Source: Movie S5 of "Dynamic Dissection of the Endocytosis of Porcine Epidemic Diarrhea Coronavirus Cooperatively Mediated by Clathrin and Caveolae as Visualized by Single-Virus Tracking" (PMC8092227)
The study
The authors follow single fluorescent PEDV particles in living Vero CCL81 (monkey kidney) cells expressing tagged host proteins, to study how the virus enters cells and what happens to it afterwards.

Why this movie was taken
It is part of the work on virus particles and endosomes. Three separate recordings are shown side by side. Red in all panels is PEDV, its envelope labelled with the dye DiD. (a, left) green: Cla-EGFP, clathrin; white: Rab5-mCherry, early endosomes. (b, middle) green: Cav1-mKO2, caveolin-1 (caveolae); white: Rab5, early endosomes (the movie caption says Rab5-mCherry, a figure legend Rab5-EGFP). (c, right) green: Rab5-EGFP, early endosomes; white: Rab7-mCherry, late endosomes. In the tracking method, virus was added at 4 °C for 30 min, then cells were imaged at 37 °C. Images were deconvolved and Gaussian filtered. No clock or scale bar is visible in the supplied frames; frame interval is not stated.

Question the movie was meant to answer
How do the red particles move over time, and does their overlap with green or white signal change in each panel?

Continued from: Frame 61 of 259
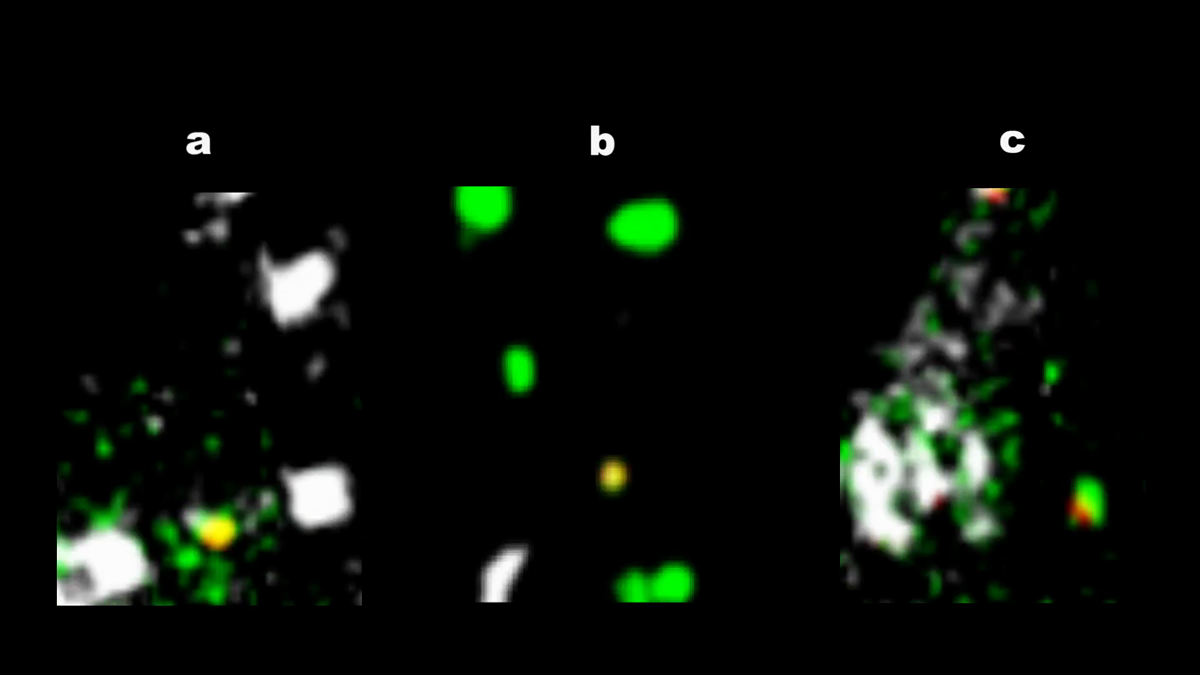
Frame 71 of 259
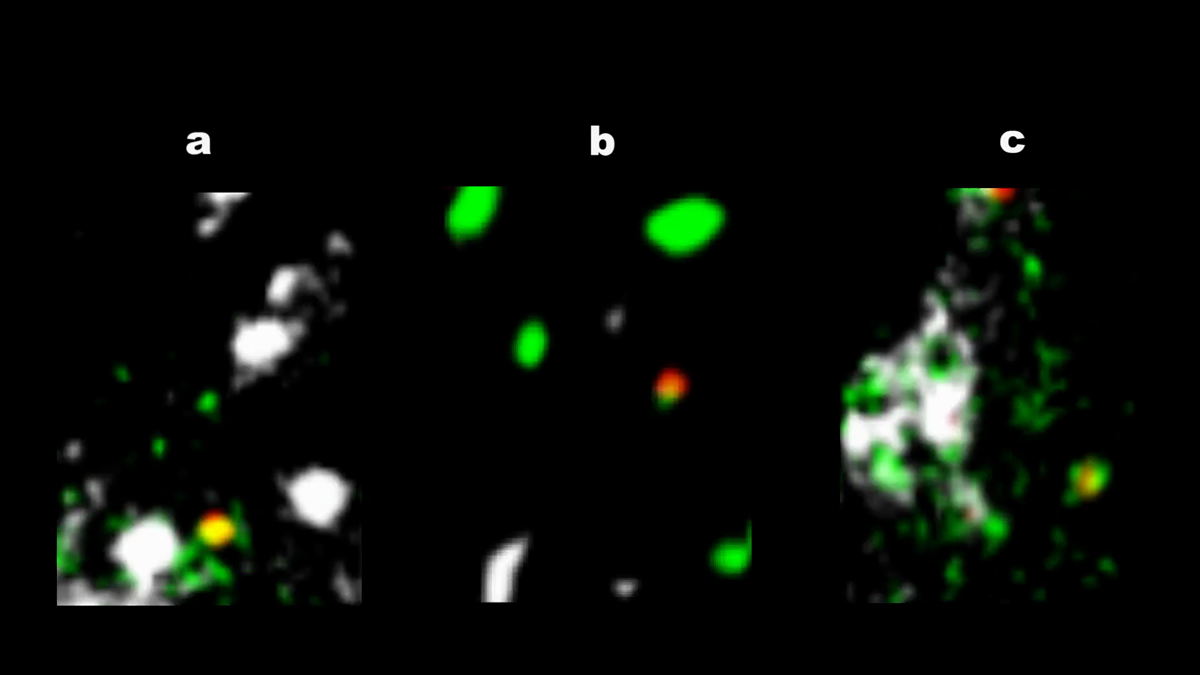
PEDV in b is now moving fast after its long pause, and some caveolin-1 goes with it. A short step comes first, then a much longer one, toward the reappearing small Rab5 endosome but without touching it. Departure right after caveolin-1 reached its peak fits release of a caveolin-1 carrier, probably motor-driven, though release itself is not visible. Overlap falls to about half the virus and then mainly to a trailing edge, so some caveolin-1 may be left behind; sequential channel capture could also produce the trailing offset.

In c, the outlying virus moves a little farther back, then reverses. The Rab7 network shifts the same way during the reversal, by more than half as much, so little of that step is the virus's own transport. Rab5 stays attached and goes from flanking to surrounding the virus, favouring residence inside an early endosome; Rab7 remains absent. The Rab7 network reshapes around Rab5-lined openings, with only faint virus specks.

In a, the Rab5 that had touched the virus since the start is gone, while clathrin still covers most of the particle. That long contact therefore ended without handover. A large Rab5 endosome shifts toward the stationary virus without overlapping it.

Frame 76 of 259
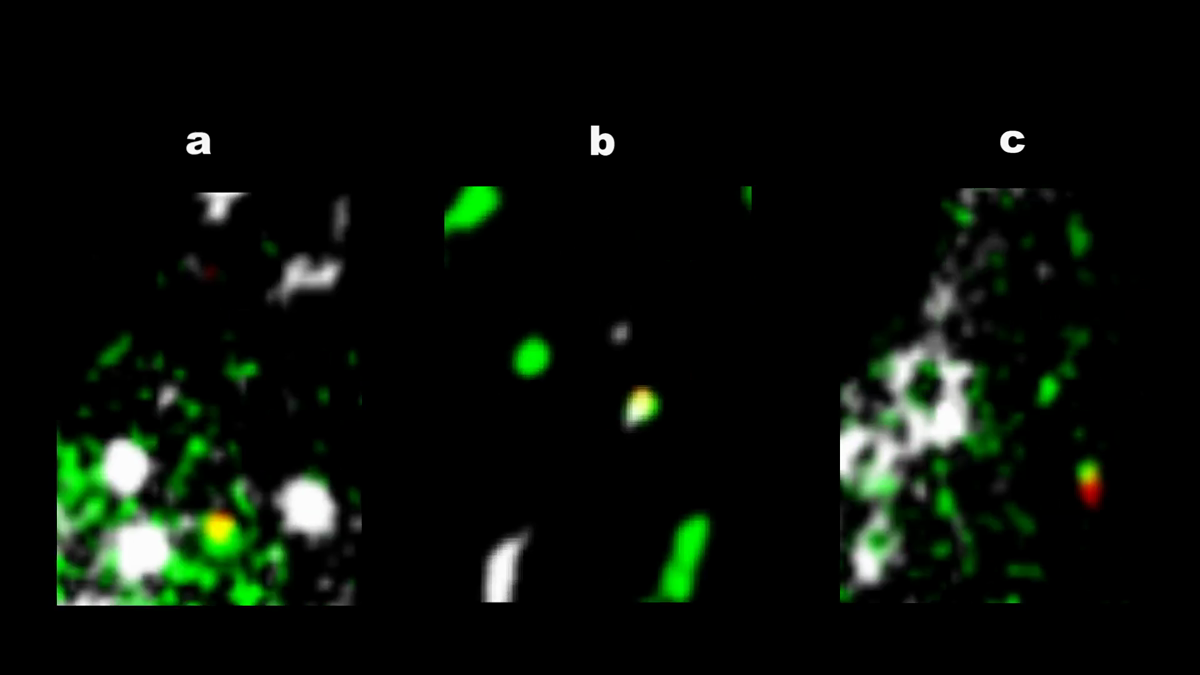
PEDV in b has now met Rab5 while still carrying caveolin-1, the first clear three-way overlap in that cell. The virus steps again, farther than the small downward shift shared by nearby bodies. Rab5 covers one side and caveolin-1 most of the particle, extending along the opposite edge. The small Rab5 endosome it had been approaching remains separate, so Rab5 probably came from an endosome entering focus or from recruitment to the virus's own carrier. This fits a caveolin-1-positive carrier docking or fusing with an early endosome, but only continued joint movement would separate that from a passing contact.

In c, Rab5 retreats from surrounding the outlying virus to one end as the virus moves slightly, weakening the case for enclosure but not for attachment. Rab7 is still absent, and the virus at the field edge is no longer visible.

In a, clathrin reappears widely and forms a rounded body extending beyond the stationary virus. It is larger than a typical single pit, so it could be clustered coats or clathrin on an endosome. The large Rab5 endosomes remain separate from the virus.

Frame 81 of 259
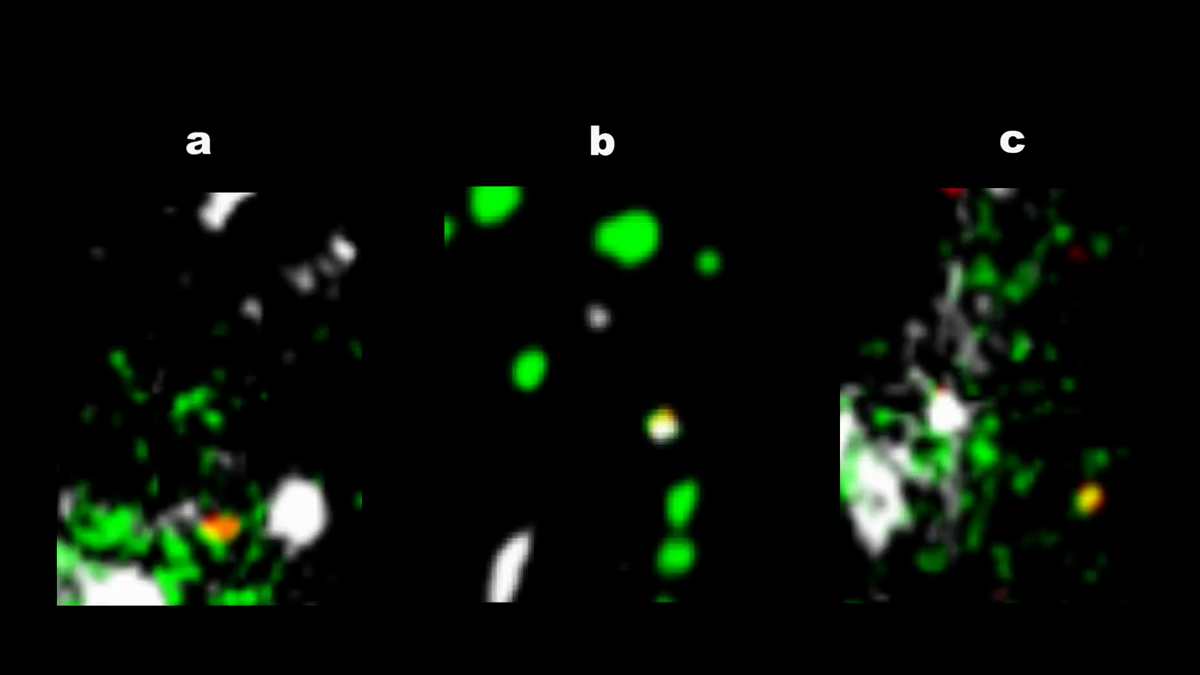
PEDV in b now travels with Rab5, which was the test set in the last note. The virus takes another step while the small separate Rab5 endosome moves the opposite way and the nearest caveolin-1 body shifts only slightly, so drift is excluded. Rab5 keeps about the same share of the particle, again toward one side, and caveolin-1 shows where Rab5 does not cover it. A passing contact is therefore less likely: virus, Rab5 and caveolin-1 probably share a carrier, either a caveolin-1 vesicle fused with an early endosome or one that has recruited Rab5.

In a, the rounded clathrin body shrinks to a remnant beneath the stationary virus, and clathrin overlap weakens. This could be partial uncoating, but earlier losses reversed. A thin Rab5 structure approaches one side without covering the virus.

In c, the outlying virus moves slightly and Rab5 again covers its core, without Rab7, so attachment persists while their arrangement varies. The Rab7 rings give way to denser bodies, one with faint virus signal at its edge, too little to show delivery.

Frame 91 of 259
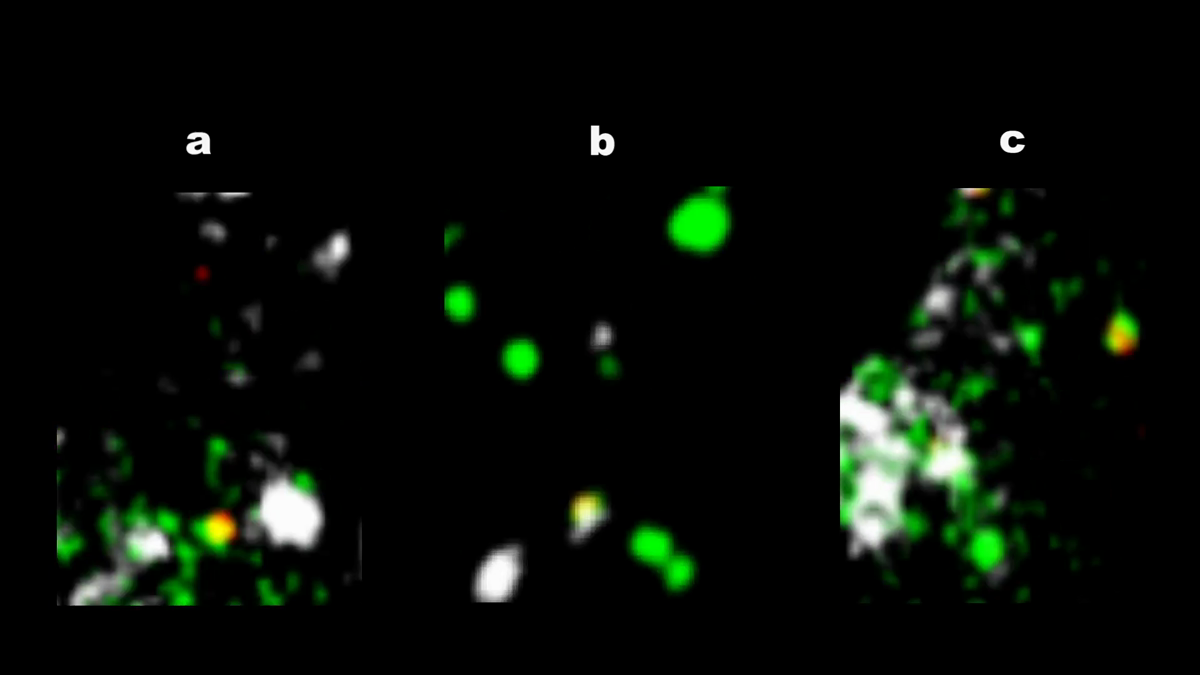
PEDV in b is now carried quickly, and both Rab5 and caveolin-1 go with it. After a short step the virus makes a long run toward a large Rab5 endosome without reaching it, while neighbouring bodies move less and in different directions. Rab5 stays over one side and leads, and caveolin-1 still overlaps the virus core. This strongly favours a shared, probably motor-driven carrier over passing contact.

In c, the outlying virus seems to make a long run along the cell, then a shorter step the same way. Rab5 shifts from one flank to the leading end, without Rab7. A faint particle seen earlier farther along leaves identity slightly uncertain. Virus at the field edge again overlaps Rab7, but its arrival there was not followed.

In a, clathrin overlap with the stationary virus weakens further, then recovers over most of it, so the suggested partial uncoating reversed again. Rab5 does not replace it. A second, faint virus, glimpsed among the outlying Rab5 structures early in the recording, is visible there again and overlaps none of them.

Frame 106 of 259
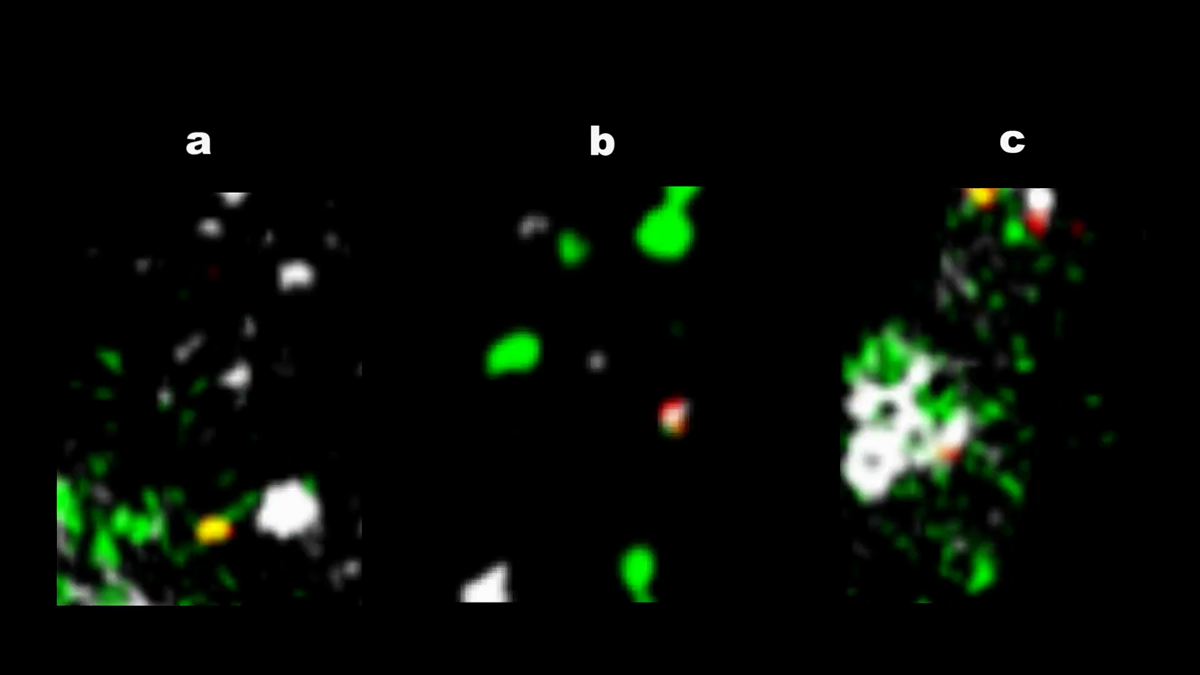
PEDV in b keeps running in its shared carrier, but the carrier seems to be losing caveolin-1. The virus turns away from the large Rab5 endosome, makes two long steps, then moves sideways. Rab5 stays with it throughout, while caveolin-1 goes from covering most of the particle to a trace at its rim. This could mean caveolin-1 is being sorted out or diluted as the carrier becomes a Rab5 early endosome, but earlier losses reversed.

In c, the outlying virus first travels with Rab5, then vanishes from its track as a Rab5-poor virus appears against a Rab7 body near the field edge. This is the best handover candidate so far, but another virus at that edge, now Rab5-positive, could be its source. Virus at the main network sharpens beside Rab7, suggesting docking, as clear Rab7 rings surround dark lumens.

In a, clathrin overlap dips a little but still covers about three quarters of the nearly stationary virus; Rab5 still does not replace it.

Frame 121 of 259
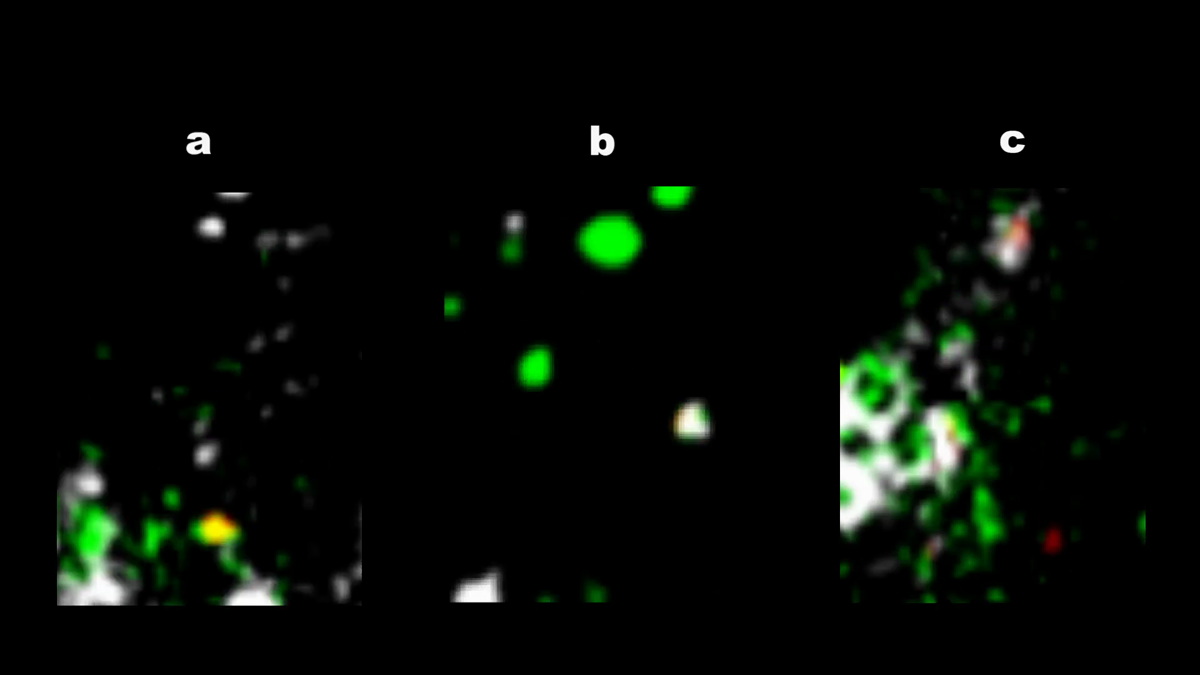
PEDV in c now rides a late endosome. The virus beside the Rab7 body near the field edge moves inward with it, then back outward, while the main network shifts the same way by less than half as much. This joint, two-way travel suggests motor-driven transport of a shared compartment. Rab5 joins the virus partway, then largely fades while Rab7 persists. That fits a late handover step, but the pair began Rab5-poor, so brief contact with an early endosome is equally possible. Another Rab5-rich virus appears just outside the network, then disappears as mixed virus, Rab5 and Rab7 signal strengthens on the network's flank. That could be docking, but virus was already there. A separate virus appears without either marker.

In b, the long run ends in small shifts. Rab5 first shrinks to about a third of the virus, then covers nearly all of it, supporting residence in an early endosome whose Rab5 domain shifts. Caveolin-1 recovers only partly and then shows mainly at the rim, although bright overlap could hide it, so its suggested loss remains unproven.

In a, the large Rab5 endosome moves away while clathrin stays on the stationary virus, so no handover occurs.

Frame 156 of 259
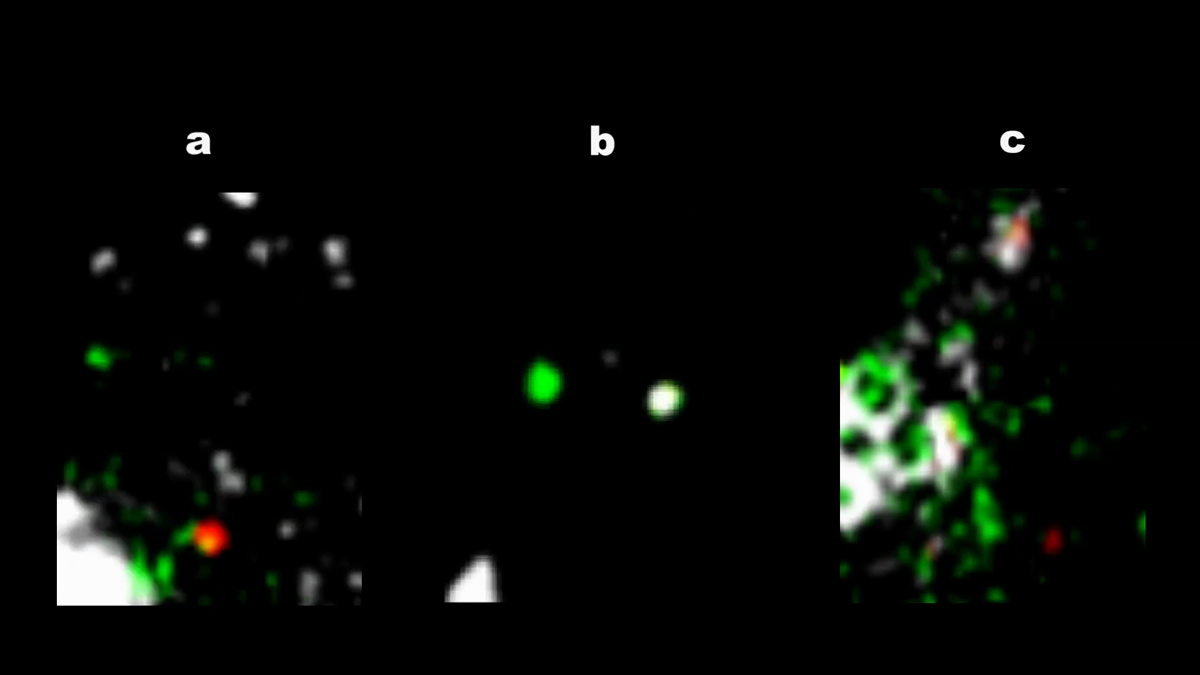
PEDV in a is losing its clathrin, in the strongest candidate for uncoating so far. Clathrin still covers most of the nearly stationary virus midway, then shrinks to one side and finally to a faint core while other clathrin structures remain nearby. Rab5 briefly covers one side before this loss, then withdraws, and the large Rab5 compartment building up nearby does not reach the virus. So no handover is shown, and because earlier losses reversed, the loss must last to count.

In b, the virus wanders back and forth rather than running, partly in step with the nearest caveolin-1 body, so some of this motion is drift, though it ends closer to that body. When Rab5 briefly shifts aside, strong caveolin-1 overlap appears. With a similar share of the virus uncovered earlier, little caveolin-1 showed, so its level in view really varies and masking by Rab5 is not the whole cause; the carrier may turn or move in focus. Rab5 then covers the virus again, fitting a carrier that retains both proteins.

Panel c is identical throughout, so its recording has apparently ended; this is not biological arrest.

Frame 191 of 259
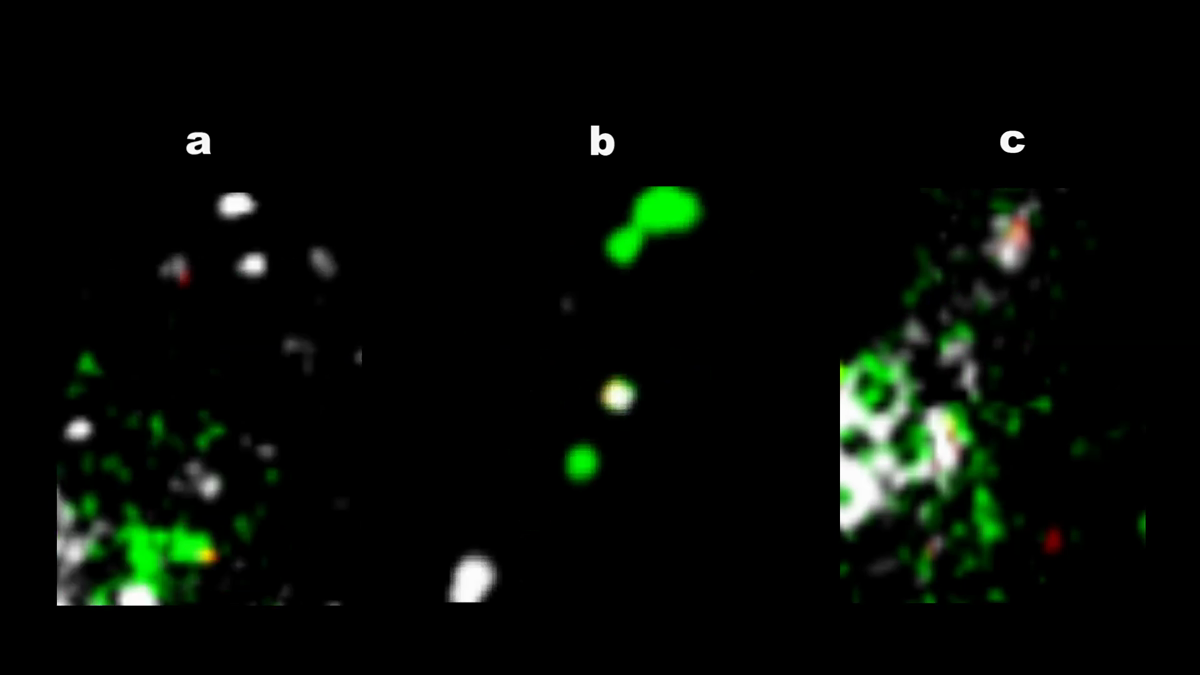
PEDV in a has its clathrin back, so the uncoating I favoured in the last note did not last. The virus nearly keeps its place while clathrin again covers most of it, then fluctuates from side to side. A large neighbouring clathrin assembly reorganises and finally reaches the virus, so overlap there is now harder to tell from crowding. The virus's visible signal has shrunk; leaving focus or bleaching could explain that as readily as membrane change. Rab5 only brushes one flank, so no handover is shown. A second, faint virus ends beside a Rab5 endosome elsewhere, which is contact only.

In b, the virus makes several steps one way, then returns and turns again, a slow excursion rather than a lasting run. The nearest caveolin-1 body moves away and returns along its own path, excluding a shared carrier with it. Rab5 shifts to one side, then re-covers the virus, fitting a flexible but lasting early endosome association. The exposed virus first shows little caveolin-1, then more. Larger caveolin-1 bodies join by a neck, away from the virus.

Panel c remains frozen.

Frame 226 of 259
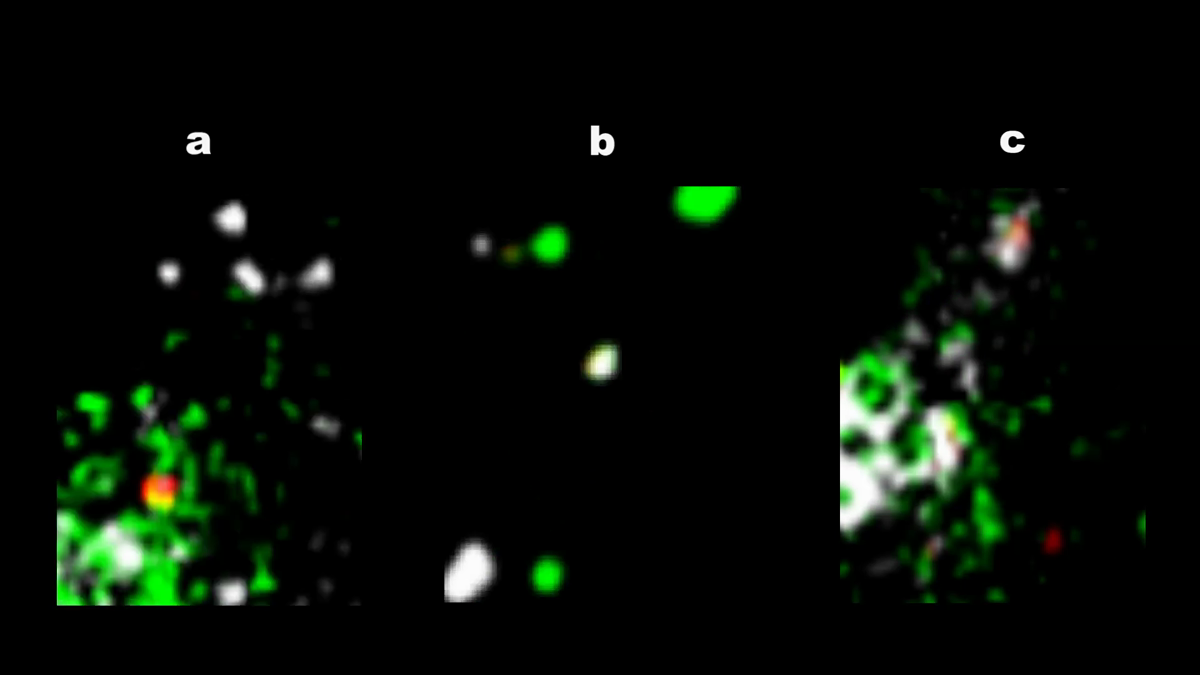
PEDV in a finally breaks from its long-held position. After staying put through most of this interval, it appears to make one long step away from the dense clathrin region, toward the outlying Rab5 endosomes, which hold their places, so drift is excluded. Clathrin overlaps one side afterwards, which could be a moving clathrin-bearing carrier, but clathrin is so dense here that chance overlap is about as likely, and the jump leaves identity slightly uncertain. Virus signal enlarges again just before the step, so a focus change explains the last note's shrinkage better than bleaching. Rab5 abuts the virus before the step and forms a small patch within it afterwards, without covering it. A second virus flares against an outlying Rab5 body, then separates from it.

In b, the nearest caveolin-1 body briefly joins the virus carrier by a narrow bridge, then separates and moves far away. This fits reversible docking, or closeness below resolution, without lasting fusion. Rab5 shifts around the virus, exposing clear caveolin-1, then covers it again, supporting a carrier with both proteins. A second virus flares at the tip of a large caveolin-1 assembly, then fades between caveolin-1 and a Rab5 body: contact, not delivery.

Panel c remains frozen.

